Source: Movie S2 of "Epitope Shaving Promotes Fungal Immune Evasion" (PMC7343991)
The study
The authors grow the fungal pathogen Candida albicans under different conditions, examine the β-1,3-glucan exposed on its cell surface, and test how immune cells respond to the fungus.

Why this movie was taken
It is one of a set comparing how macrophages interact with yeast of different genotypes and growth conditions. Here the yeast are wild type (strain SC5314), grown in glucose plus lactate, then inactivated with thimerosal and mixed at 3 yeast per macrophage with mouse bone marrow-derived macrophages. A companion movie uses yeast grown in glucose alone. The view is a single greyscale panel with no fluorescent marker shown, taken on a spinning disk microscope. The methods give one image every 2 min for 2 h; this file has 45 frames, fewer than that would give, so the exact time per frame is unsure. No clock or scale bar is printed. The last frame looks degraded, so fading of detail there may be a video file artefact.

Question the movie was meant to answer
How do macrophages interact with wild-type yeast grown with lactate, and how many yeast, if any, do they engulf?

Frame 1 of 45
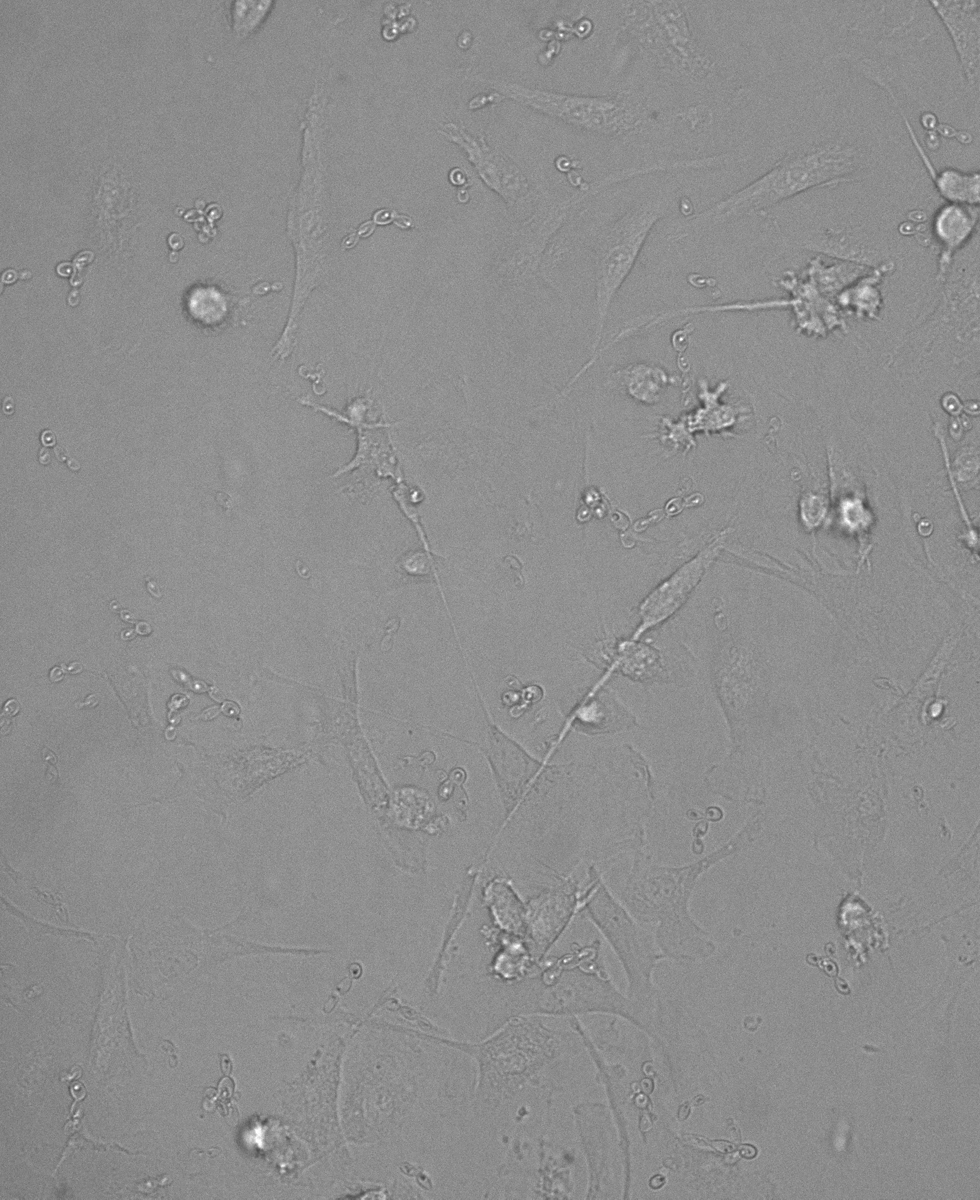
Bone marrow-derived macrophages are sharing a dish with killed Candida yeast, and most of the fungus still lies free between them. Many macrophages are spread so thin that they barely contrast with the medium, some are drawn into spindles with long processes, and a few are rounded or bristle with ruffles and spiky protrusions, which probably reflect actin-driven probing of their surroundings. The yeast are refractile ovals in small clusters and chains of mother and bud, presumably caught mid-division when thimerosal inactivated them. Being dead, they should neither bud nor form hyphae, so any later change in their position must come from the macrophages or from drift.

In other work, macrophages recognise Candida partly through Dectin-1, which binds β-1,3-glucan, and actin then builds the phagocytic cup [PMC3694848]. Outer mannan normally hides much of that glucan, and lactate lowers exposure further by inducing secreted glucanases that are thought to shave it off the surface [PMC9765427]. This movie therefore tests how readily macrophages find and engulf lactate-grown wild-type cells.

A few yeast already touch macrophages, including a chain leading to the spiky cell near the centre of the close-up and clumps beside the crowded group lower in the field. A single transmitted-light plane cannot separate attached from internalised yeast, so uptake must be judged from what follows.

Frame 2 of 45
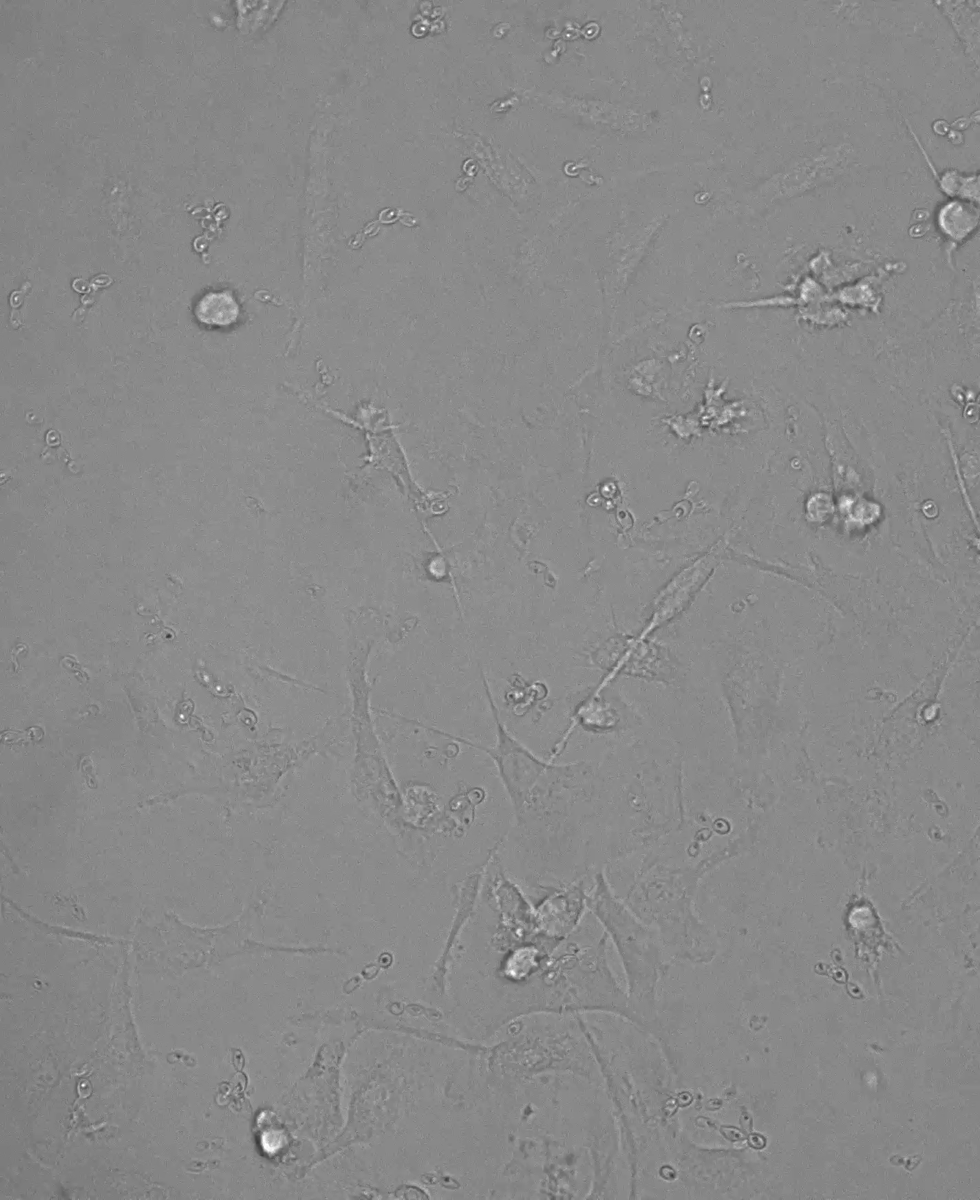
The macrophages are remodelling their shape, but none has clearly engulfed a yeast. The spindle-shaped cell has lost most of the far end of its long process, which now stops near the edge of the neighbouring macrophage instead of running on toward the crowded group. The fine strand below the small cell further up has also shortened, and that cell looks rounder and more compact. Both changes fit the ends detaching and actomyosin pulling the processes in, although a focus shift may hide part of each strand.

Some free yeast have turned and shifted even far from any macrophage, so this movement is passive, probably settling or stirring in the medium. The chain beside the spiky cell has dimmed along its buds, but its mother cell and the faint row below it still lie next to that macrophage, so the contact is neither lost nor proven. The pair beside the granular macrophage left of centre still sits at its edge, making it a better candidate for real binding.

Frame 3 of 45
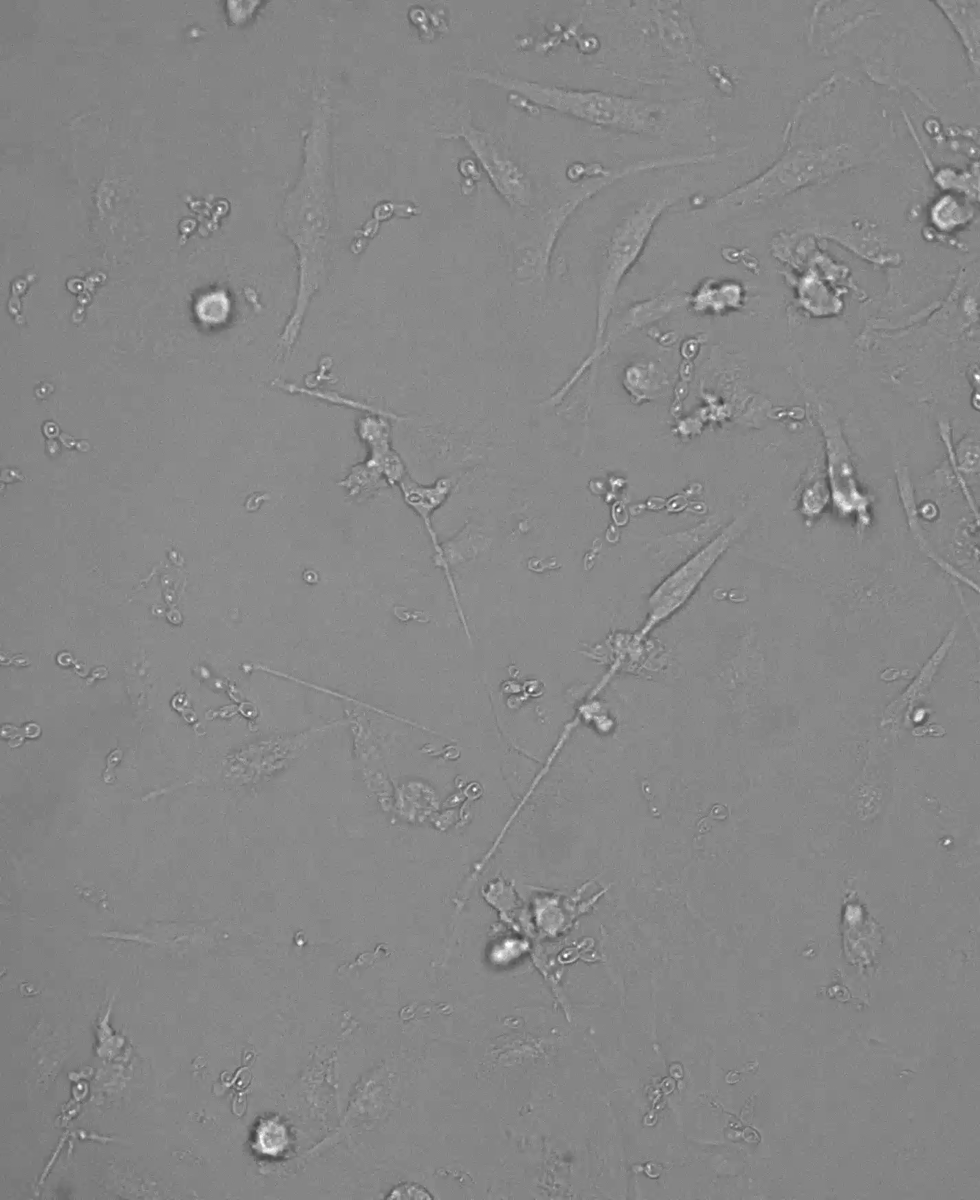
The macrophages are still changing shape and touching yeast, but no uptake is clear. The long process of the spindle-shaped cell again reaches the crowded group, and the strand below the small cell is long once more. The retraction I described was therefore probably a focus effect, since spread cells higher in the field have sharpened while many lower ones have faded.

Some remodelling seems real. The spiky cell at upper right has drawn its protrusions into a compact, ruffled mass, and a bright two-lobed body now sits where its long process ran, either a contracted part of the cell or a neighbour that has crawled in. The bright body on the long central process has also become lobed, although its thin skirt is out of focus. Actomyosin contraction with membrane ruffling could do this, though rounding from stress is also possible.

The yeast beside the granular macrophage left of centre have stayed at its edge for three frames, which supports attachment. The chain beside the ragged, spiky macrophage is sharp again and its lower end reaches that cell. Yeast now also lie against the underside of the round macrophage at the upper right margin, and a clump borders the crowded group. Their outlines remain distinct, so these are contacts, either captured or drifted in, rather than demonstrated engulfment.

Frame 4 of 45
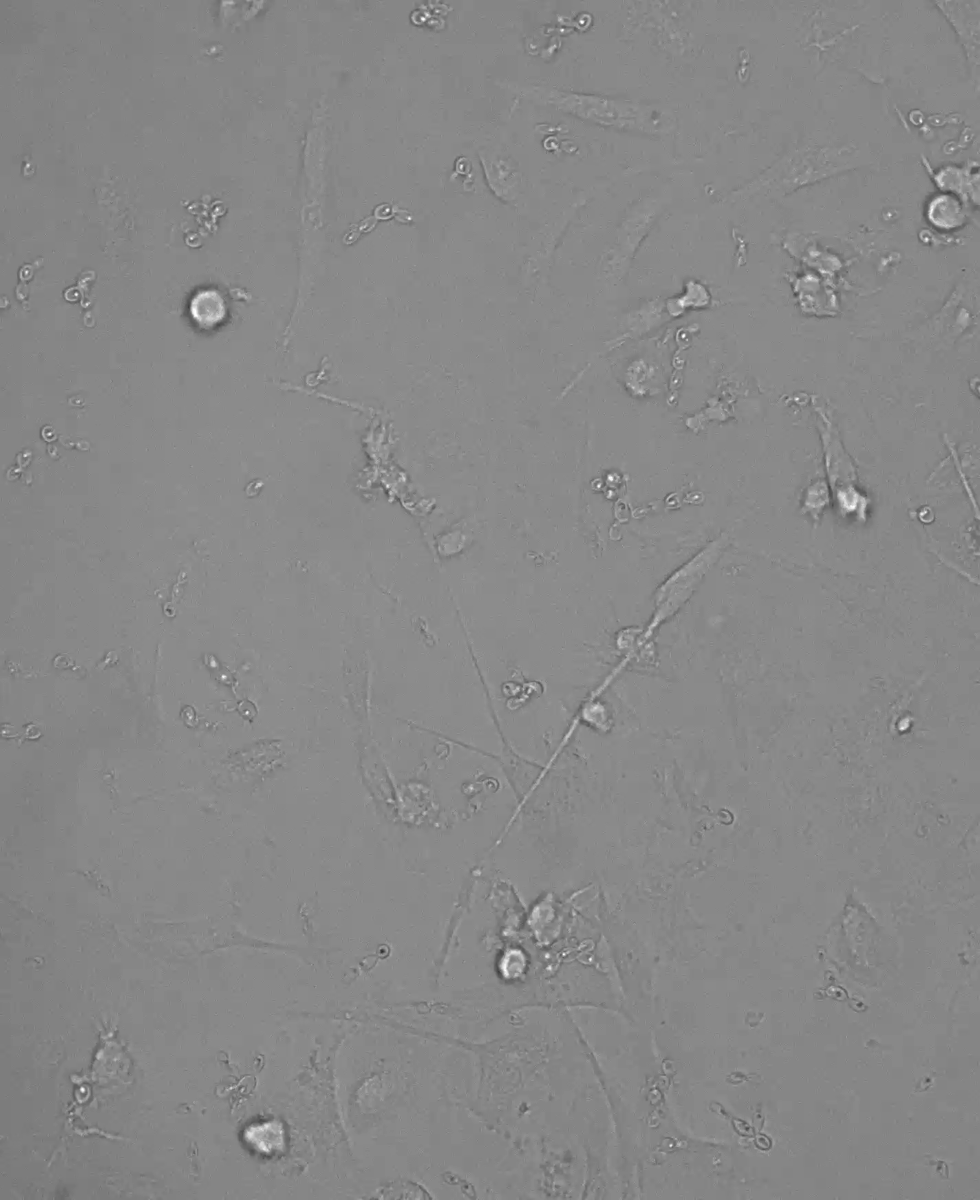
The macrophages keep reshaping their edges, still without a clear engulfment. The lobed body beside the spindle cell's long process has drawn into one smoother, rounder mass, which fits cortical actomyosin tension smoothing out its lobes. The bristly cell further up the same process now shows a clearer body with fine radiating fibres, probably filopodia or retraction fibres. At lower right, a compact macrophage now looks broad and triangular, suggesting spreading. Focus has shifted again, so the newly visible flat cells below the crowded group, and the fading of those above, are not evidence of movement.

The yeast beside the granular macrophage left of centre now appear slightly separated from it, so my case for firm attachment is weaker. The chain above centre also no longer meets the ragged macrophage, which has shrunk back from it. Three contacts hold: the clump at the crowded group, the yeast under the round macrophage at the upper right margin, and a large mother yeast with a trail of buds at the edge of a spread, granular macrophage at far lower left. Their separate outlines still favour surface contact over uptake.

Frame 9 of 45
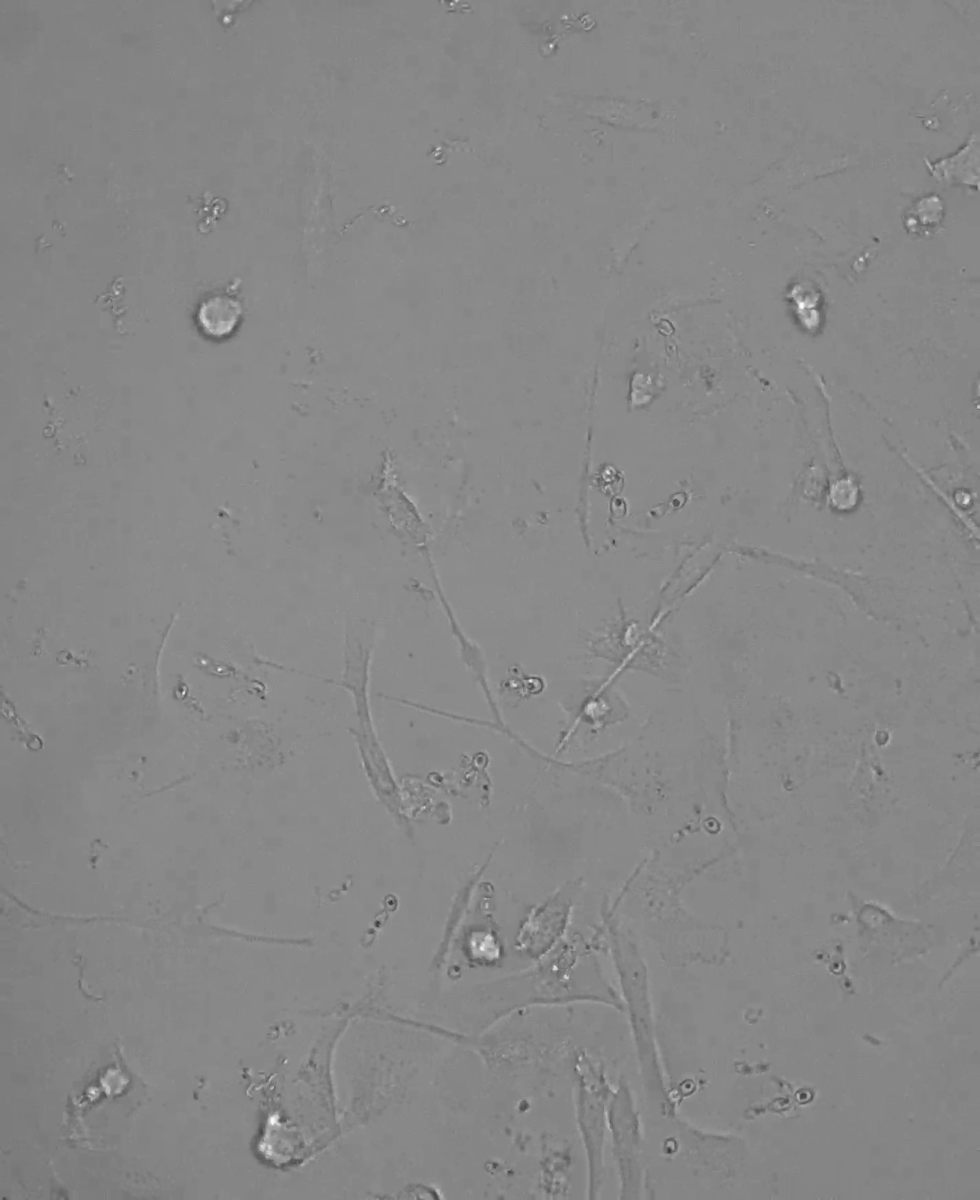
The macrophages keep switching between rounded and spread shapes, still without a clear engulfment, but several now hold yeast at their edges. The ruffled cell at upper right draws in its fringe and persists as a dense two-lobed body slightly lower down, while the cell below it gathers its bright end into a smooth ball on a thin tail, both consistent with actomyosin contraction. Conversely, the ragged cell left of centre smooths into a tapered body aligned with the long strand below it, and the round macrophage near the lower left loosens into a granular, partly spread cell, probably by re-adhering.

Contact looks best at the far lower-left macrophage. It contracts from a spread, granular sheet into a compact body while the mother yeast of a budded chain stays against its edge and the buds trail away from it. Yeast also remain against the shrunken cell at the upper right margin, and in the crowded group a chain now touches the top of the bright round macrophage. The cluster beside the loosening lower-left macrophage is dimmer but still has its outlines, and the cell pushes a short protrusion toward it, probably probing. Faint detail is being lost across the field, so fading outlines cannot be counted as engulfment.

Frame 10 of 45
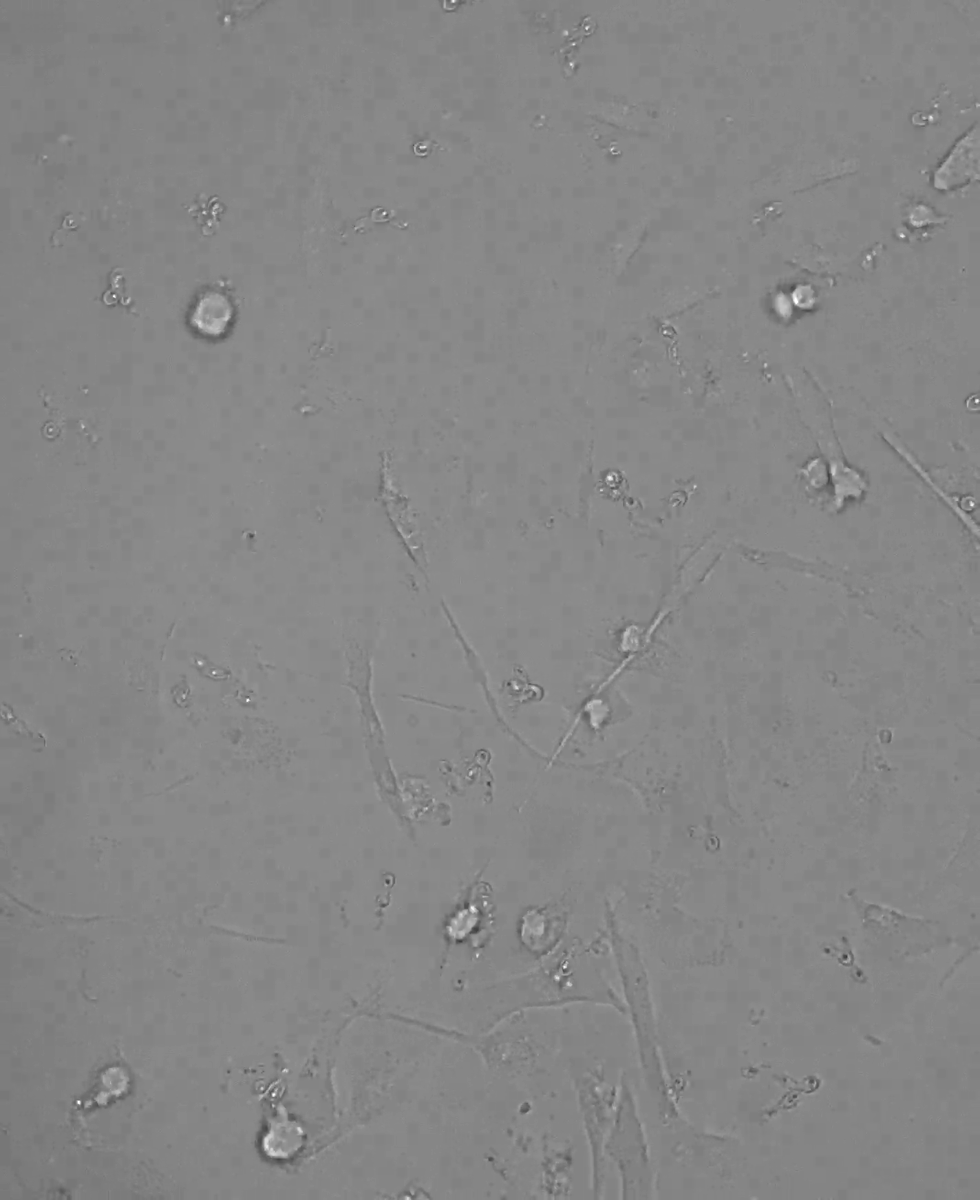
The bright macrophage in the crowded group is crawling with a yeast chain against it, which makes it the best capture candidate so far. In frame 9 this round cell lay beside a thin spindle with the chain running off its top. It has now moved up onto the spindle, and the chain lies along its ragged side with the ring of the end yeast still clear beyond it. Contact that outlasts the cell's movement favours binding, but the visible outlines show that no phagocytic cup has closed around the chain. The angular neighbour has rounded up, probably through cortical actomyosin tension.

At upper right, the two-lobed body has resolved into two adjoining balls, either touching cells or a late division. Below it, one rounded cell has re-spread while its partner has compacted.

The lower-left macrophage has rounded again but keeps its short protrusion, which now touches the nearby yeast cluster. The cluster's outlines are sharp, so this is probing contact rather than uptake.

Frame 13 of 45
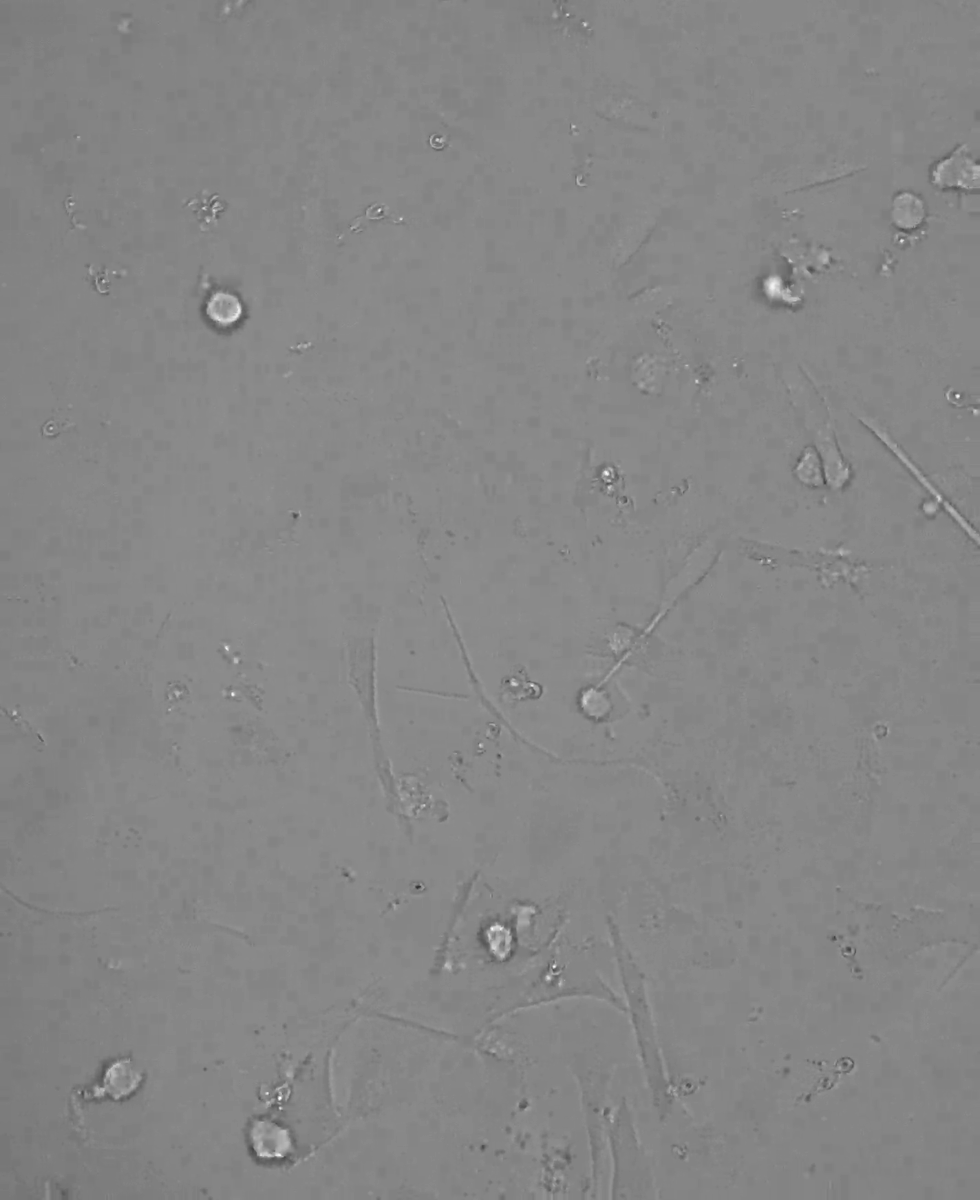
The macrophages are still crawling, rounding and re-spreading, and one yeast chain becomes the best candidate for uptake. The bright cell in the crowded group still carries the chain at its top in frame 11. One frame later the cell has shifted down beside its neighbour and the chain is gone, while a yeast clump close by stays sharp, so blur alone does not explain the loss. The macrophage may have engulfed the chain, but it may equally have swung over and hidden it, or shaken it off; no cup is seen.

In the centre, the long process loses its tip abruptly at the end of the interval, now stopping at the lower macrophage, which rounds and enlarges. The nearby curved process stays sharp, favouring real retraction, perhaps after detachment. The upper macrophage instead flattens, still fringed with fibres.

At upper right, one of the two balls appears to spread into a ragged sheet, while a yeast-bordered cell rounds smoothly with its yeast still outlined beneath it. At far lower left, the mother yeast sits pressed into the macrophage's margin with its buds trailing outside. The other lower-left macrophage withdraws its protrusion from the yeast cluster without taking any up.

